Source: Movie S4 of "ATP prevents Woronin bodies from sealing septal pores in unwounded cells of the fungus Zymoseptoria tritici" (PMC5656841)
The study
Neighbouring cells of this filamentous fungus are separated by septa, each perforated by a small pore. The authors rupture single living cells with a 405-nm laser pulse (200 ms) and use live imaging and electron microscopy to study what happens at the septa and at the Woronin bodies, small organelles found near the pores.

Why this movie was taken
It is part of the basic description of wounding. The cells express free cytoplasmic GFP (shown in grey, brighter where there is more GFP), so the signal reports the cytoplasm; septa and Woronin bodies are not labelled. Widefield fluorescence. Three panels side by side, apparently three separate examples; in each, the lower cell is the one injured by the laser and the upper is the intact neighbour. Yellow arrowheads mark the septa. The printed clock (seconds and milliseconds) runs from 00.000 to 06.516; whether zero is the laser pulse is not stated. Scale bar 2 µm.

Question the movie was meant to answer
What happens to the cytoplasm on each side of a septum when one of the two cells is ruptured?

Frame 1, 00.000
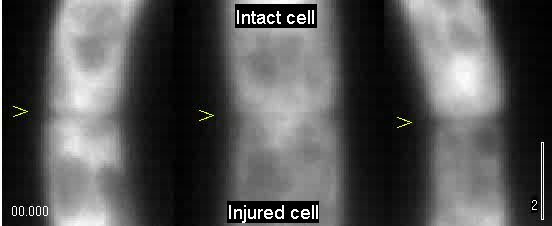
Each panel shows two neighbouring cells of a *Z. tritici* filament, divided by a cross-wall with a small central pore. In filamentous ascomycetes generally, such pores let cytoplasm pass between cells, so neighbours share resources but also share risk. Each cell is under turgor, and if one bursts, its pressure collapses and the neighbour's cytoplasm could be driven through the pore and lost. Woronin bodies, unlabelled here, are known in other ascomycetes to plug the pore after wounding. The laser injury to the lower cell therefore tests whether the upper cell bleeds or is sealed off, and how quickly.

At this moment the cells on both sides of every septum still hold cytoplasm, since free GFP fills them to their edges. Darker rounded areas are probably vacuoles or other organelles that exclude GFP. The septum shows as a thin GFP-poor band in the left pair and as little more than side notches in the middle one; the pore itself is not resolved. In the right pair the intact cell is clearly brighter than its neighbour, with GFP concentrated near the septum. That could mean limited exchange through the pore, unequal cell thickness or focus, or loss already begun, as the pulse time is not given. No outflow can be judged from one frame.

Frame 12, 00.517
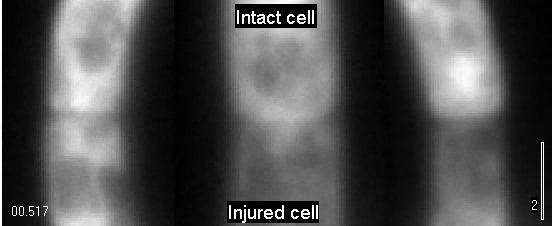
The injured cells are losing GFP signal while their neighbours keep theirs, but only the middle pair shows a pressure change. Free GFP fades below the septum over half a second, by about a quarter in the middle and right pairs and a tenth in the left, whereas the intact cells stay about as bright. Leakage through the wound would do this. So would bleaching by the wounding light, which is aimed at one cell and need not dim the other. The left and right septa stay flat, so those injured cells have probably not yet lost their turgor, and bleaching or a very slow leak fits them better than expulsion under pressure. The right pair's continuing decline makes it more likely that its loss had begun by clock zero.

In the middle pair, the intact cell's end now stands out as a rounded front bulging toward the injured cell. Its turgor is probably pushing the septum toward the side that is losing pressure, though contrast alone also sharpens this edge. A GFP-rich cone below the septum's centre persists but dims. It was there at the start, so it may be residual cytoplasm or inflow through the pore. The intact cells' steady GFP rules out massive bleeding so far, but neither a small leak nor a plugged pore can be distinguished.

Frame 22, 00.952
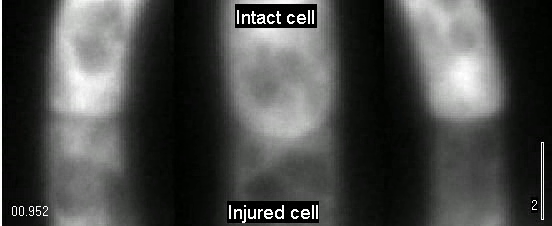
The pressure difference across the middle septum is now bending it. The intact cell's rounded front advances by roughly 0.4 µm into the injured cell, slowing toward the end, while its lateral edges stay near the wall. Its GFP-poor vacuole-like bodies shift the same way, so turgor is probably pushing the contents against a flexible cross-wall that still holds. The injured cell keeps its width, so its pressure may have dropped only partly.

The left and right septa stay flat although their injured cells have by now lost about a quarter and nearly half of their GFP signal, which turns the left septum into a sharp step. A cell bursting under its own turgor would be expected to lose pressure early, so this fading is probably a slow leak, bleaching by the wounding light, or both, in cells that still hold pressure. All three intact cells remain bright, which argues against substantial bleeding through the pore.

The GFP-rich cone in the middle injured cell thins into a dim, oblique strand between darker bodies. That favours residual cytoplasm being drained or displaced over a sustained jet, but a small leak remains possible, and pore plugging is not shown.

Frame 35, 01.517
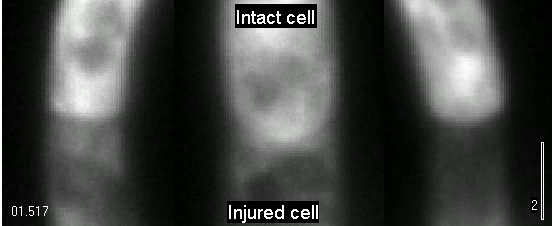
The left and right injured cells still appear to hold pressure, because their septa remain almost flat even though more than half of the right cell's GFP signal, and about half of the left's, has gone. Their boundaries drift toward the wound by only about 0.1 µm or less and scarcely curve, and growing contrast could account for that. In the left injured cell, GFP fades steadily next to the septum while the oblique edge of that region stays in place. The organelles are therefore not being swept out, and the signal is fading where it lies, as expected from bleaching by the wounding light or a slow loss of soluble protein. The right injured cell keeps dimming without visible movement of its contents.

The middle front creeps only about another 0.1 µm, so this cross-wall is probably nearing a balance between the pressure difference and its own stiffness. The injured cell beside it has lost little width, so it may not have fully deflated.

No GFP plume enters the fading cells, and the intact cells stay bright. Pore flow must be small or blocked, though a plug cannot be seen and a slow leak would be diluted.

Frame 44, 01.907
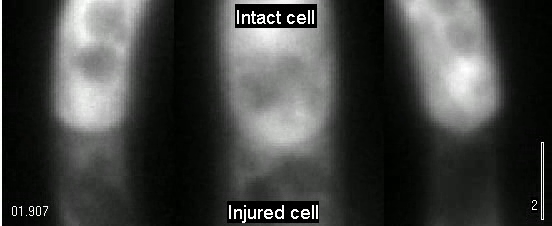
The left and right injured cells now give way, and their intact neighbours push the septa toward the wound. From about 1.65 s both boundaries, flat until then, become convex within a quarter of a second and are still moving at the end of this interval. The left centre advances about 0.35 µm, but its rims advance too, by perhaps half as much, and the vacuole-like body behind it travels with it; this is bending added to a shift of the whole cell end. The right centre advances about 0.25 µm while one rim barely moves, so more of that movement is bending, and its GFP-rich patch stays nearly in place. Both filaments shift sideways by 0.1 µm or less at the same moment, as if a load had been released. A fall in turgor in the injured cells explains all of this together.

These cells had already lost at least half of their GFP signal, so fading and loss of pressure are separate events here. The middle front scarcely changes, fitting a balance between pressure and septum stiffness. The intact cells remain bright and no plume crosses the bulges, so pore flow is still small or blocked, by a mechanism not visible here.

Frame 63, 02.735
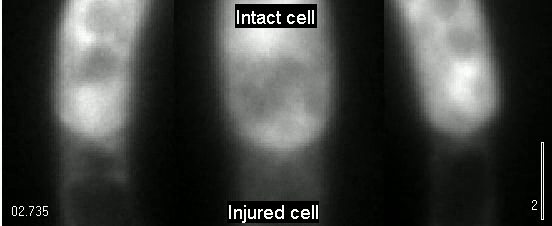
The middle injured cell deflates, so its wall draws in and its internal order breaks down. Its outline narrows in two steps, between about 1.8 and 2.0 s and again, by about 0.25 µm, within a single frame near 2.3 s, while its intact neighbour keeps its width. The GFP-poor bodies beside the septum keep their oblique edge until that second step, are abruptly displaced by it, and fade into nearly uniform dim signal by about 2.7 s. They were probably pushed toward the wound or ruptured as the cell collapsed; because both sides of the cell moved inward, a focus shift alone is unlikely.

The left and right injured cells lose much of their remaining signal near 1.95 s, when the glow around all three wounded cells also falls abruptly. Part of this drop is therefore probably the wounding light switching off rather than cytoplasm leaving.

The middle front advances little further and becomes a broader, smoother dome. The left septum eases forward by nearly another 0.2 µm and the right by about 0.1 µm, both slowing, as expected near a pressure balance. Faint GFP lies just beyond the left bulge, off-centre, and less clearly beyond the right. It could be residual cytoplasm, blur from the dome, or a minor leak. The intact cells remain bright, so massive bleeding is still absent, but sealing is unproven.

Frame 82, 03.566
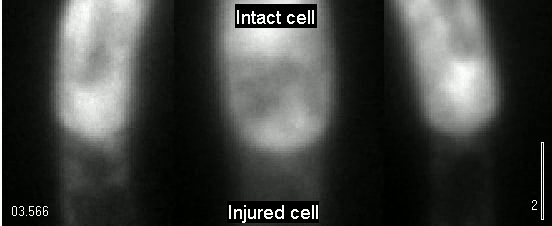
The septa have settled into a near-steady bulge, so turgor in the intact cells is probably balanced by septum stiffness. All three domes hold their shape and advance by no more than about 0.1 µm over 0.8 s, with no recoil that would suggest the intact cells are losing pressure.

Contents still rearrange inside the intact cells. In the left one, the vacuole-like body narrows progressively from a broad, rounded shape into an oblique streak as GFP-rich cytoplasm fills in beside it. It may be deforming, turning or leaving focus. Its lower end moves by no more than about 0.1 µm, so this looks like local movement rather than bulk flow to the pore. The middle cell's GFP-poor region shifts more subtly.

The faint GFP beyond the left bulge does not form a plume. It brightens slightly late in the interval, but so does the intact cell, so a small focus change may be enough to explain it. A darker zone farther from the septum also begins to fill with faint signal, so some residual cytoplasm may be spreading away from the septum, and slow seepage through the pore cannot be excluded. The middle injured cell dims further. Plugging remains unseen.

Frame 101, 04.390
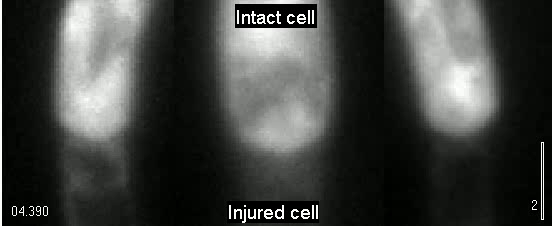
The wounded pairs stay in the same mechanical standoff, so the intact cells are still holding turgor. All three septa remain bulged, with no measurable advance or recoil, and GFP stays concentrated behind them. A sizeable unsealed leak should by now dim or relax these cell ends. A blocked pore, or one with very little flow, fits better, but no plug is visible.

Organelles keep shifting inside the living cells. The left cell's vacuole-like body, earlier a fading streak, becomes a sharper wedge with an oblique lower edge that has drawn back from the septum by about 0.2 µm, so it was probably turning or deforming rather than disappearing. In the middle cell the GFP-poor region resolves into an oblique band above a GFP-rich cap. None of these bodies is drawn toward the septum, which argues against strong flow to the pore, although focus could contribute.

Patchy GFP persists in the left injured cell without forming a plume from the bulge, most likely trapped cytoplasm among remaining organelles or membranes. The darker zone beyond it continues to fill faintly, so some of this material is probably working loose and spreading away from the septum.

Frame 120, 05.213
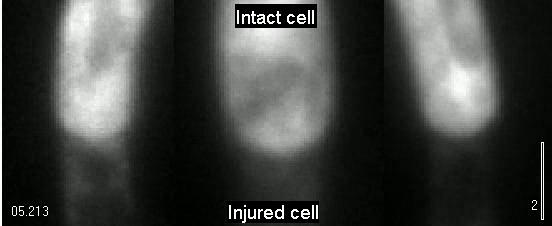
The pressure standoff across the septa persists: all three cross-walls stay bowed toward the wounded cells, with no clear advance or recoil, so the intact cells are probably still holding most of their turgor. GFP remains abundant behind each septum, and no plume emerges from any dome. Another 0.8 s of stability further disfavours a large open leak, but it cannot separate a plugged pore from very slow seepage.

In the left intact cell, the vacuole-like body's narrow tip gradually blunts and draws back from the septum as GFP-rich cytoplasm occupies the space. Its deformation is therefore reversible, and its direction is opposite to suction toward the pore, although turning or a focus change could contribute. The middle cell's GFP-poor band keeps its oblique course.

The left injured cell's patchy GFP becomes fainter and less distinct, and the middle one dims slightly. Residual cytoplasm is probably still dispersing, so the "trapped" material I described may be only slowly released; bleaching may add to the loss.

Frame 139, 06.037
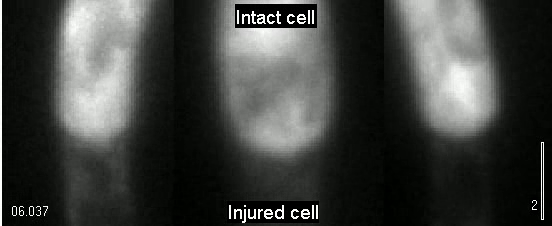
The intact cells still hold their pressure and their cytoplasm. All three septa keep their bulge with no recoil, and GFP stays abundant right behind each of them, with no plume crossing into the wounded cells. The standoff has now lasted more than three seconds, so any remaining pore flow must be very small. That fits a blocked pore, although neither a plug nor the pore itself can be seen.

Inside the living cells, organelles keep rearranging locally. In the middle cell, the oblique GFP-poor band loses its clean outline late in the interval, as a finger of GFP-rich cytoplasm extends from the cap into it, away from the septum. In the right cell, the GFP-rich patch broadens beneath the vacuole-like body. The left cell's vacuole-like body only fluctuates in shape. Such varied movements look more like ordinary organelle motion than drainage, though focus may contribute.

The left injured cell's residual GFP barely changes near the septum, while the zone farther away brightens a little. Residual cytoplasm is probably evening out along the dead cell rather than simply being lost, although slow seepage through the pore would look similar. The middle injured cell continues to dim slightly.

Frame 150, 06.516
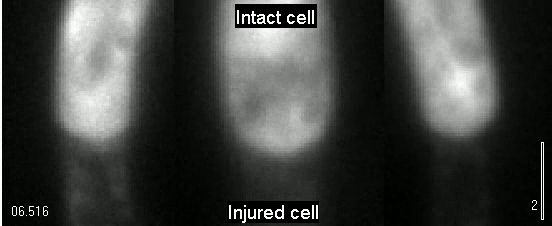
The intact cells end the recording still pressurised and full of cytoplasm. All three septa stay bowed into the emptied cells without recoil, and no GFP plume crosses them. Only local rearrangement continues. In the right cell, the GFP-rich patch loses its extension toward the septum and contracts into a compact spot beneath the vacuole-like body, so the broadening I noted last time was transient. GFP is not being drawn toward the pore; organelles are probably shifting around this pocket, or it is moving slightly in focus. The middle cell's GFP-poor band softens further.

Across the movie, wounding drains one cell of most of its GFP signal within seconds, at first while the left and right injured cells still resist their neighbours and then with a loss of pressure, whereas the neighbour keeps its contents and pushes the septum toward the wound. The septum therefore works as a flexible barrier that confines the damage. Its pore must be blocked or pass very little; in other experiments on wounded *Z. tritici*, Woronin bodies move into the pore, in most cases from the intact side (PMC5745230), but these frames show neither the plug nor when it forms.

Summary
Neighbouring *Z. tritici* cells share a perforated septum, so a rupture that releases one cell's turgor could also drain the next. At 00.000 GFP fills both cells of each pair, although the right injured cell is already dimmer. The injured cells then lose GFP signal, most of it by about 2 s, through leakage and probably some bleaching by the wounding light. The intact cells stay bright and press on the septum. The middle boundary bows by about 0.95 s. The left and right stay flat until about 1.65 s, when half or more of their neighbours' signal has gone, and then become convex by about 1.9 s. The middle injured cell narrows abruptly between about 1.8 and 2.3 s, as a cell losing turgor would. By about 2.7 s all three septa have moved roughly 0.4-0.9 µm toward the wound, partly through small movements of the filament, most clearly in the left pair. They then hold without recoil to 06.516, while organelles in the intact cells rearrange locally. The septum thus acts as a flexible barrier, and its pore must be blocked or pass very little. In *Z. tritici*, Woronin bodies wider than the pore plug it after wounding (PMC5745230), but no plug is visible here.

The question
The injured cell loses most of its GFP signal, whereas the intact cell keeps its own and bulges toward the wound. The movie answers this clearly at the level of bulk cytoplasm. Comparing 00.000 with 01.517 shows the loss below each septum; 02.735 shows the domes, and 05.213 and 06.516 show GFP still abundant behind them, with no plume crossing. How much of the early fading is leakage and how much is bleaching cannot be separated, because the wounding light strikes only one cell. How the intact cell is protected is answered only in part. Sustained bulging suggests retained turgor, but pressure was not measured, and slow or brief early leakage could be missed. The frames cannot show whether, when or by what the pore is closed, and the pulse time is unknown; an abrupt fall in the glow around all three wounded cells near 1.95 s may mark its end.

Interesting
1. In the left and right pairs GFP falls by half or more while the septum is still flat, then the septum bends within about 0.25 s. The fading may be bleaching or a slow leak, with the burst coming later. I am fairly confident of the order, but unsure of the cause. Marking the pulse, tracking GFP released into the medium, and repeating with a light dose too low to rupture the cell would separate these.

2. The middle injured cell narrows in two abrupt steps, the second within one frame near 2.3 s, when the GFP-poor bodies beside the septum are also displaced. Both edges move inward while the intact cell keeps its width, so deflation is likely; a companion movie with a plasma-membrane marker shows injured cells losing about a third of their width as the septum bends. My confidence is good for the middle cell and low for the other two, whose dim signal blurs their edges. Wall, vacuole-membrane and ER markers would show what gives way first.

3. In the left injured cell, faint GFP spreads from about 3 s into a darker zone farther from the septum, while the signal beside the septum changes little. Residual cytoplasm may be evening out, or a very slow leak may be feeding it. My confidence in the cause is low. Photobleaching the emptied cell after sealing, and watching for recovery, would distinguish them.

